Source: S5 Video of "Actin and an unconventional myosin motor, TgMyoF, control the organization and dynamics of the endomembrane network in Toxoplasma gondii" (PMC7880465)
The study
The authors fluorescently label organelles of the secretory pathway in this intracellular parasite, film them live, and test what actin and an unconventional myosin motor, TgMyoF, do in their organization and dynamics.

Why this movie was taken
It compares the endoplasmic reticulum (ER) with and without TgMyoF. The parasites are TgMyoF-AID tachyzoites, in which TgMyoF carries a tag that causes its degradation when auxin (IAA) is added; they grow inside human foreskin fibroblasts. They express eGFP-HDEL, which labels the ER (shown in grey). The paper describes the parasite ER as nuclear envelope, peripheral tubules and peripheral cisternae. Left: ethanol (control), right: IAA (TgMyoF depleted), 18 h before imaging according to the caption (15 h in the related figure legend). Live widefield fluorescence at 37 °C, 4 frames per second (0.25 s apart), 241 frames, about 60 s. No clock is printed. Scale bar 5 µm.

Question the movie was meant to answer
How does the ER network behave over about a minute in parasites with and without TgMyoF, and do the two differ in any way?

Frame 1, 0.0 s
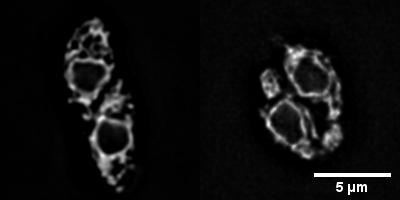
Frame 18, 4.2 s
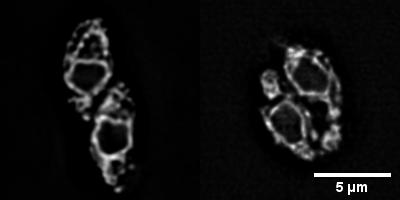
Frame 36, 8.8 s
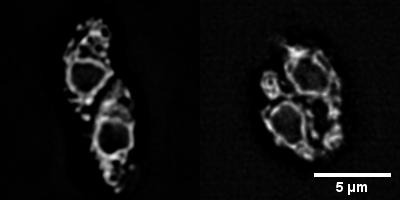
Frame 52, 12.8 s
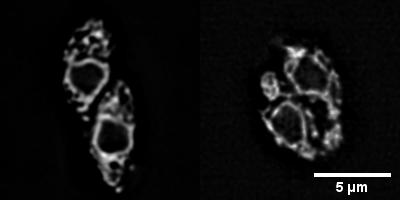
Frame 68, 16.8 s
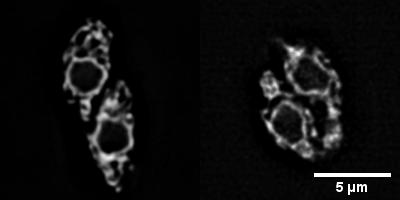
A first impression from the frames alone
A fixed ER point at the cell end persists while the tubules joining it are repeatedly replaced. Seen: a separate ER bead stays at the upper parasite's end from 0 to about 14 s. The knot's tubule nearly reaches it at 12 s and joins it at 14.8 s. From then on the ladder, stalk, rod, loops, V and final hook all end within a few tenths of a micrometre of that point. The lower parasite also keeps a terminal bead at its far tip all minute. The notes treat these as separate events and do not say that the endpoint is conserved. Inference: a stable ER contact or anchor may sit near the cell pole, for example at the basal complex, the pellicle or an unlabelled organelle, and regrowing tubules may keep finding it. The simpler alternative is that the tapering cell end confines any tubule to the same place. The identity of this pole is not labelled.

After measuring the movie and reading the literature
ER keeps a fixed spot at cell's rear
In both control Toxoplasma cells of one movie, a small piece of ER stays at the rear tip for a minute while the tubules linking it to the rest of the ER fade and re-form; two wild-type cells in another movie did not show it clearly.

Two limits first. Whether anything holds the ER at the rear of the cell cannot be tested in this movie: there is no second marker, no depth and no bleaching. And the one replication test ran against a general rule: in the two wild-type cells of S4 (DMSO) the rear tip is not exceptionally persistent, and the front tip ranks higher.

Within the movie itself the observation is solid. The parasite ER is a restless network, yet in 2 of 2 control cells one ER element stays at the narrow rear end for the full minute. In the upper cell a bead is present in every frame (peak never below 89), while the in-plane path joining it to the nuclear envelope drops almost to background, mostly in the first 14 s. A ladder, a stalk, a V and a hook then end on the same spot. In the lower cell a crescent just inside the tip does likewise, although its link thins rather than vanishes; the more distal bead the first reader named is another object, which fades to about half.

The tapering cell could funnel any tubule to one place. That helps explain the tight position, but not the pattern along the axis: 0.3-0.5 µm in front of the upper bead, where the cone is only slightly wider, ER disappears at times (9-17), while at the bead it never falls below 83. No pixel at a matched distance from the edge is as persistent in the upper cell (0 of 618); in the lower cell 5 of 428 are. Against a special rear, the upper front end is never empty either, although its ER wanders more.

In S4, ER does remain at both rear tips by eye and seems to detach in one, but the link falls below half the tip in only 2 of 121 frames. Drug and knockdown panels are mostly still and say nothing.

What is seen is persistence; anchoring is inference. A passively lodged ER pocket would look the same, and gaps may be tubules leaving focus. An attractive holder is the basal opening to the residual body, where FIB-SEM traced a putative ER tubule (PMC6785269). Static nodes with remodelling around them are known in plant ER. The source paper shows this vacuole in Fig 7D but analyses its front end. The next step is 3D imaging with a basal-complex marker in many cells, bleaching the bead while it looks detached.

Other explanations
1. ER pocket passively lodged in the end, no tether. For: needs nothing extra; would look identical. Against: nothing in the movie. About 40%.
2. Taper alone brings passing tubules to the same place. For: small lateral SDs partly reflect the narrow cone; S4 tips show nothing special. Against: the slightly wider neck 0.3-0.5 µm away empties while the tip does not. About 20%.
3. Links continue out of the focal plane, so apparent detachments are optical. For: widefield, single plane, bead does not dim. Not tested; compatible with all the others and likely.
4. Residual body or neighbouring cell. For: faint spots beyond the tips; lower distal bead fades independently. Against: upper bead and lower crescent are joined in plane by bright tubules. About 5%.
5. Drift, bleaching, repeated frames: excluded.

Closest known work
PMC6785269 (opened), nearest in this organism: FIB-SEM of CAP-mutant and complemented vacuoles; a putative ER tubule enters parasites via the basal pole. Same: ER at the basal pole. Differs: fixed cells, no dynamics.
PMC5216105 (opened) and PMC4033215 (opened), nearest in behaviour: plant ER has static nodes, possible plasma-membrane anchors, around which tubules remodel; actin and myosin XI dependent. Differs: plants, many cortical nodes.
PMC5375643 (opened): actin and membrane connections at the residual body; no fixed ER point in passages seen.
PMC7880465 (source, opened): ER motility.
PMC9845740 (abstract only): mitochondrion-pellicle contacts.
Left as new: in two live Toxoplasma cells, the persistence of a rear ER point over 60 s while its links change.

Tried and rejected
Drift, duplicate frames, bleaching: rejected. First frame sheets had wrong coordinates; not evidence. Rear steadier than front as a general rule: holds in this movie, fails in S4. S4 left-cell detachment: weak, 2 of 121 frames. IAA and CD as negatives: unusable, ER mostly still. Lower 'terminal bead' as the fixed point: rejected, it fades. Nine literature searches gave no report of a fixed rear ER point in live Toxoplasma.

